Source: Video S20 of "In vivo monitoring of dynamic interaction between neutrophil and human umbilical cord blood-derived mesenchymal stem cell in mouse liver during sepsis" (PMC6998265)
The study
The authors give mice human umbilical cord blood mesenchymal stem cells (MSCs) or saline, inject lipopolysaccharide (LPS) 24 h later to model sepsis, and image the liver of living, anaesthetised mice by two-photon microscopy to follow host cells and MSCs.

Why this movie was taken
It is the LPS-only condition in a set of four (control, LPS, MSCs + LPS, MSCs only) in CX3CR1-GFP+/− mice. By the methods, the mouse got saline instead of MSCs, then LPS (0.5 mg/kg, intraperitoneal) 6 h before imaging. Green is GFP in CX3CR1+ cells, which the authors identify here as resident hepatic stellate cells; blue is second harmonic generation, from fibrillar collagen. Red is for labelled MSCs in this set, but none were given here. The small pale spots are not explained. Single panel; stacks with 1 µm steps over 40 µm depth, every 60 s; printed clock 0 to 32 min. Scale bar 40 µm.

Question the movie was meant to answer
What are the number, shape and movement of the green cells in the liver after LPS without MSCs?

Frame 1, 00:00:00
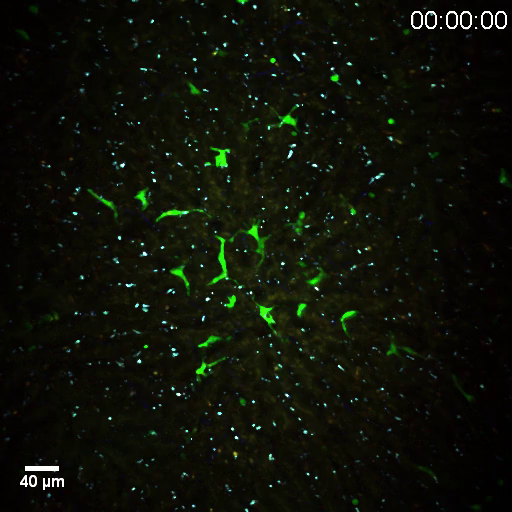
The liver here is about six hours into a systemic response to LPS, without MSCs to modify it. Hepatocyte plates normally lie beside blood-filled sinusoids, with stellate cells in the narrow space between hepatocytes and endothelium, where they store vitamin A and help maintain matrix. LPS acts through TLR4 on macrophages, endothelium and stellate cells, driving cytokine release and recruiting leukocytes. CX3CR1 is the fractalkine receptor, and its GFP reporter marks cells the authors call resident stellate cells. In other work it also labels monocytes, liver macrophages and dendritic cells (PMC10945343), so GFP alone does not settle identity.

Roughly twenty GFP+ cells are well resolved, scattered singly and mostly in the centre of the field. Many are elongated or branched, some reaching about 60 µm, with bent processes that probably follow the spaces between hepatocytes, which are unlabelled. A few compact, round cells about 8 to 11 µm across could be monocytes or cells cut by the edge of the imaged depth. Collagen signal is limited to a few short, faint strands, so no fibrosis shows in the depth sampled now. The unexplained pale specks might be autofluorescent lipid or pigment.

The movie can now test whether these cells patrol, extend processes or stay put; attributing their number or shape to LPS requires the control movie.

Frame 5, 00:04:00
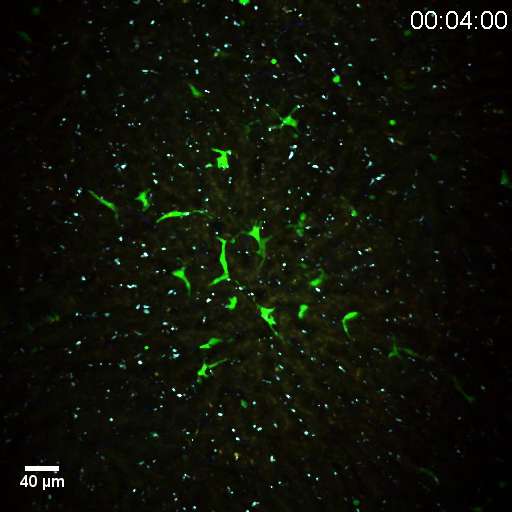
The GFP+ cells are holding their positions, behaving as tissue-anchored cells rather than patrolling ones over these four minutes. Each elongated or branched cell keeps its body and main processes, and the small displacement of about 2 µm is shared by neighbouring cells and specks, so the tissue moved slightly rather than the cells crawling. Stable processes fit stellate cells held against matrix and hepatocytes, but sessile macrophages or dendritic cells could look the same.

The compact round cells also stay put, moving less than about 1 µm relative to the tissue. In other work, patrolling monocytes crawl along liver sinusoids at about 7 µm per minute on average (PMC4072804), which would be obvious here; these cells are therefore not patrolling now, though they could be arrested monocytes or partly sampled resident cells.

Faint tissue streaks and rows of specks fan out from the central cell group, perhaps hepatocyte plates and sinusoids converging on a central vein, but no vessel label confirms this. LPS is thus not driving visible migration or remodelling on this timescale; slower changes remain possible.

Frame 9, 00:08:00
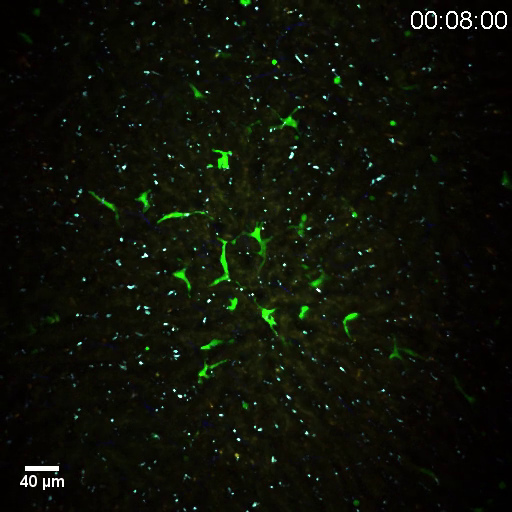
The GFP+ network stays anchored through eight minutes, with no resolved cell crawling in, leaving, dividing or rounding up. The branched cells keep their bends and branch points, and even the thin, beaded processes between the central cells persist. The tissue as a whole has now drifted about 3 µm from its starting place, and once that is allowed for, any extension or retraction is below roughly 2 µm. The compact cells also hold their places, which strengthens the case for arrested or resident cells. Cells carried by blood flow could still pass unseen between stacks taken a minute apart.

A faint, slender GFP+ streak toward the upper right margin is becoming visible in place. With no path of approach, it is more likely a cell coming into the imaged depth than one arriving.

Two central cells curve around an oval area about 45 µm wide, where the tissue streaks converge. They may be wrapping a central vein, a position that would suit perivascular stellate cells or macrophages equally well. Without a vessel marker this remains a guess, and specks within the oval could lie above or below a lumen in the imaged depth.

Stability here does not rule out LPS activation, since cytokine signalling and gene expression can change without movement.

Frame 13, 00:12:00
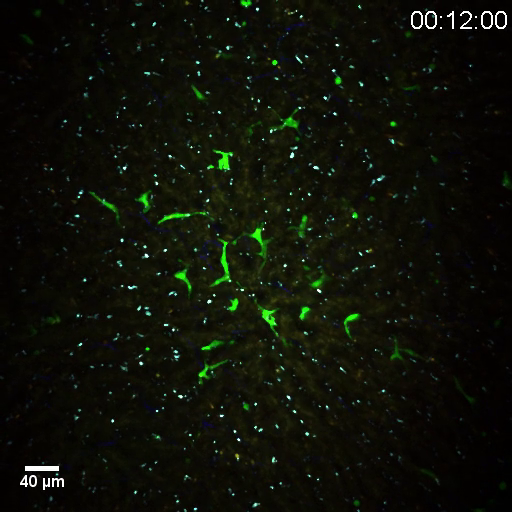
The GFP+ cells remain anchored at twelve minutes, with the same branched bodies around the oval area and the compact cells still in place. None visibly migrates, divides or leaves. Twelve minutes without crawling makes active patrolling by the compact cells still less likely, but doesn't separate arrested monocytes from resident cells.

Subtle differences do appear. A faint arc of collagen signal becomes visible beside the left-hand cell bordering the oval and strengthens over successive minutes. Meanwhile a few outlying cells look slimmer, the faint streak toward the upper right margin grows longer, and a small round GFP+ cell begins to show near the upper edge. The beaded process below the arc only fluctuates in signal, so I see no retraction. Fibrillar collagen cannot plausibly be laid down and assembled in minutes, so the tissue has probably shifted slightly in depth, bringing existing fibres and cells into the imaged volume and moving others partly out.

The arc lies on the outer side of the left-hand cell and curves away from the oval. It therefore gives little support for the collagen sleeve expected around a central vein, and that guess rests only on the converging streaks.

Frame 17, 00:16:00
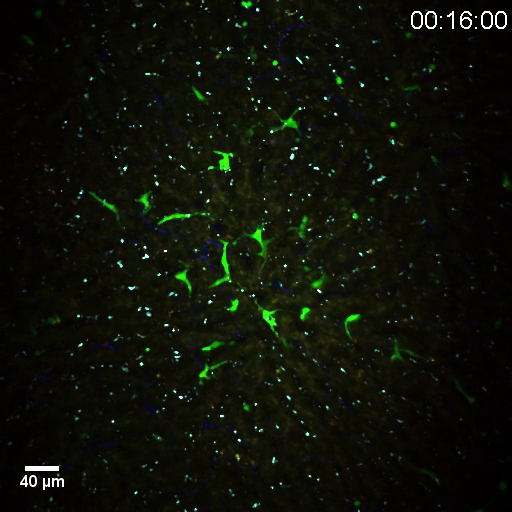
The established GFP+ cells stay anchored through sixteen minutes: each central branched cell keeps its bends and processes, and the compact cells keep their places. The thin beaded process below the oval is also still there.

New GFP+ signal does appear, however. Near the upper edge, a small round cell is now clear and a dim body emerges close to it, while the slender cell toward the upper right margin gains signal. All of them brighten in place, without a visible approach path, so they are more likely entering the imaged depth than being recruited, although arrest from flowing blood between stacks could look similar.

The collagen shows the same trend. The arc beside the oval has persisted and sharpened, and other thin, wavy fibres emerge across the field, far from the GFP+ cells as well as beside them. A gain this widespread, within minutes and without cell movement, is better explained by slow tissue drift in depth than by new matrix from LPS-activated stellate cells. The scattered fibres might be perisinusoidal or capsular collagen. If capsular, macrophages become a stronger alternative identity for some branched cells.

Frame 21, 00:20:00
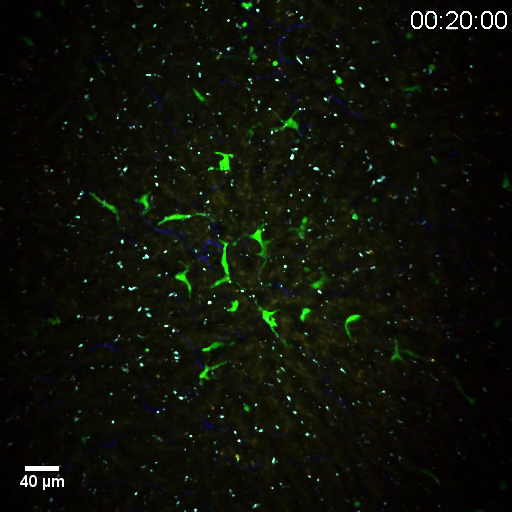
The GFP+ cells remain anchored at twenty minutes. The branched cells around the oval keep their shapes, and the compact cells hold their places, so LPS is still not producing visible crawling or process remodelling.

The collagen fibres continue to gain signal gradually. A thin, wavy strand can now be followed beneath the long cell left of the oval toward the arc, and fainter fibres show elsewhere. Because the cells beside these fibres do not move or reshape, I still favour slow depth drift over matrix secretion. Drift toward the liver surface could bring capsular collagen into the top of the imaged volume while leaving most GFP+ cells within it, though this direction is a guess. Fibre and cell run close together in places, but that doesn't show contact or synthesis.

A few dim peripheral GFP+ cells, including one near the upper edge, look brighter without an approach path. They are more likely coming into the imaged depth than being recruited, although arrival from blood cannot be excluded.

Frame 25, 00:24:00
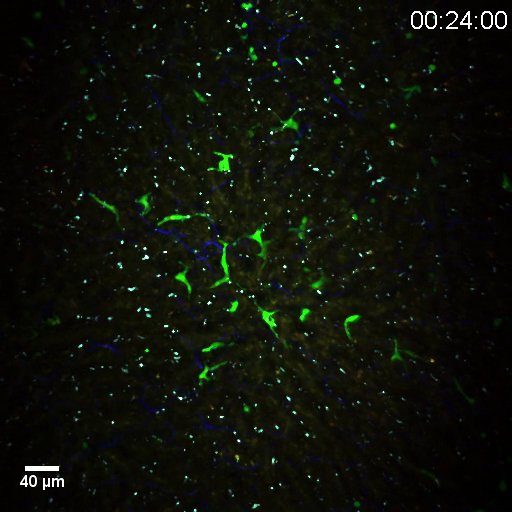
The GFP+ cells still behave as anchored residents at twenty-four minutes: the branched cells around the oval keep their arms and bends, and no cell crawls in or leaves. The compact cells also stay within a few micrometres of their earlier places. One near the upper right looks slightly more elongated, but a change that small could come from sampling it at a different depth.

The collagen is more continuous: the wavy strand beneath the long cell now runs more clearly into the arc, and thin fibres stand out in the upper field. Meanwhile a slender GFP+ cell in the upper field begins to fade in place, while the small GFP+ pair near the upper edge brightens by well over half within these four minutes and resolves into two touching lobes. Losing some structures while gaining others is what a depth shift predicts, and it argues against rapid fibrosis and makes recruitment less likely, though changing optical conditions could also raise the collagen signal. The fibres were probably there from the start, outside the depth first sampled.

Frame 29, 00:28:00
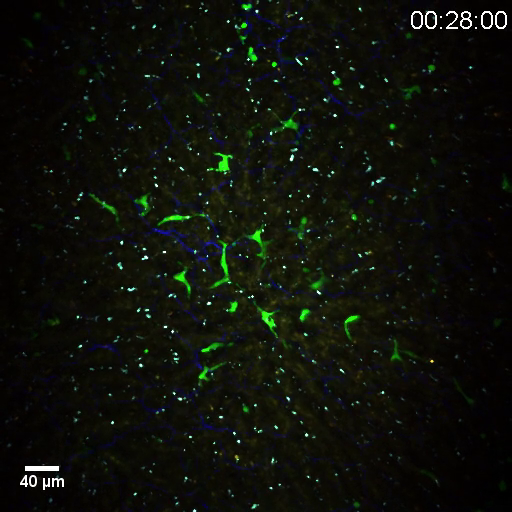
The established GFP+ cells remain anchored at twenty-eight minutes. The branched cells around the oval keep their processes and the compact cells keep their places, so nearly half an hour has passed without resolved crawling or division.

What builds steadily is the collagen signal: isolated wavy segments in the upper field now join into longer, branching strands, and the strand below the long cell is stronger. Over the same minutes the slender GFP+ cell in the upper field fades further without changing position or orientation, while the GFP+ pair near the upper edge brightens by about another half, also in place. I read the fading as the cell slipping out of the imaged depth rather than dying or switching off its reporter, since GFP normally persists for hours and no blebbing or fragmentation is seen. The pair is probably slipping in, though monocytes that arrested there are not excluded.

Collagen and some cells gaining while others dim fits continued drift, probably toward the capsule, although perisinusoidal fibres could also form such a meandering network. Small changes in GFP+ cell count here therefore shouldn't be credited to LPS.

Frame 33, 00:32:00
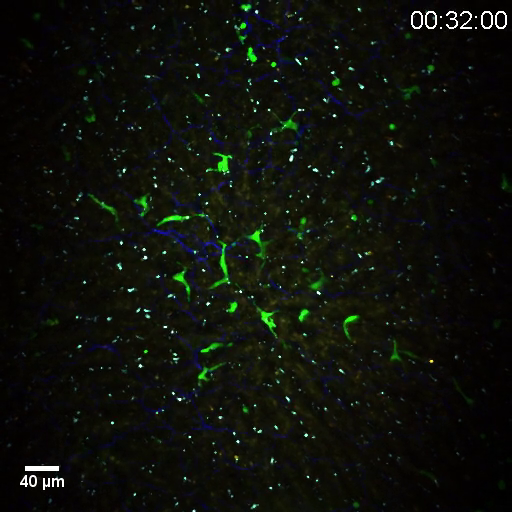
The established GFP+ cells finish the half hour as anchored as they began: the branched cells around the oval keep their arms and bends, the compact cells stay put, and none visibly crawls or divides. The slow depth drift probably continues but is easing, since the slender cell in the upper field dims a little further in place and the upper-edge pair brightens slightly, while the collagen gain levels off.

For the movie's question, CX3CR1-GFP+ cells about six hours after LPS number twenty-odd well-resolved cells plus dimmer ones, mix branched or elongated with compact shapes, and show no resolved migration. That suits stellate cells held in the perisinusoidal space, as the authors propose, but also sessile macrophages. In the companion control movie, by contrast, only about six to thirteen compact cells are resolved at a time, none branched, and several crawl 40 to 50 µm within half an hour. That field shows almost no collagen and lies in different tissue, so the contrast cannot be credited to LPS alone. Any LPS-induced change in number or shape must have preceded imaging, or proceeds too slowly to see here.

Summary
Stellate cells lie in the narrow space between sinusoidal endothelium and hepatocytes, where they store vitamin A and maintain matrix. LPS acts through TLR4 on macrophages, endothelium and stellate cells, and normally brings leukocytes into the liver. About six hours after LPS, the CX3CR1-GFP+ cells here behaved as an anchored population. From 0 to 32 min the elongated and branched cells kept their bodies, bends and main processes, and most compact cells held their places apart from about 6 µm of shared tissue drift. No cell resolvably crawled, divided or fragmented.

Fibrillar collagen signal was barely visible at 0 min, formed scattered wavy strands by 16 min, joined into a branching network by 24 to 32 min, and levelled off in the last minutes. Meanwhile a slender upper cell faded in place from about 21 min, and compact cells near the upper edge and a branched cell toward the upper right margin emerged and brightened. Matrix assembly is unlikely to be this fast, so slow depth drift, or changing optical conditions, explains this better. A similar collagen gain, with equally still cells, appears in the authors' stellate-cell example movie. Recruitment of the upper-edge cells cannot be excluded.

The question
The movie answers this partly. After LPS without MSCs, roughly twenty to twenty-five CX3CR1-GFP+ cells are well resolved, with dimmer ones around them. Their shapes are mixed: elongated, branched with bent processes, and compact or round. Movement is answered most clearly, because the central cells match in place and shape at 0, 8, 16, 24 and 32 min. Number is less secure, since peripheral cells brighten or fade, mostly after 12 min and probably with depth. The control movie resolves only about six to thirteen compact cells at a time, none branched, and several crawl 40 to 50 µm within half an hour. This contrast suggests more branched, immobile cells after LPS, but the control field shows almost no collagen and may lie at a different depth, so matched depths and several mice are needed. Nor can the movie confirm that these are stellate cells.

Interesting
First, some branched GFP+ cells may be macrophages rather than stellate cells. In another CX3CR1-GFP study, branched, sessile cells in the liver parenchyma were mostly macrophages, and their process tips moved about 1 µm per minute in control livers (PMC10945343). Here the processes look static for half an hour, so either the cells are different or LPS has quietened them. Capsular macrophages are less likely for most cells, because the authors' capsular-macrophage movie shows a far denser collagen mesh than this field, although display settings may differ. I am moderately unsure; staining for desmin, F4/80 and MHC class II, with depth measured from the capsule, would test it.

Second, two central cells curve around an oval about 45 µm wide, where tissue streaks converge. They could be perivascular cells at a central vein, placed to sense blood leaving the lobule. The nearest collagen arc curves away from the oval and does not support a venous sleeve, so my confidence is low; intravenous dextran and glutamine synthetase staining would test it.

Third, the compact pair near the upper edge emerges at about 14 min and brightens severalfold by 32 min, without a visible approach path. Depth drift is likelier, but monocytes arresting from blood could look the same. Confidence is low; faster, drift-corrected stacks with labelled vessels and Ly6C or CCR2 labelling, compared with control, would separate these.

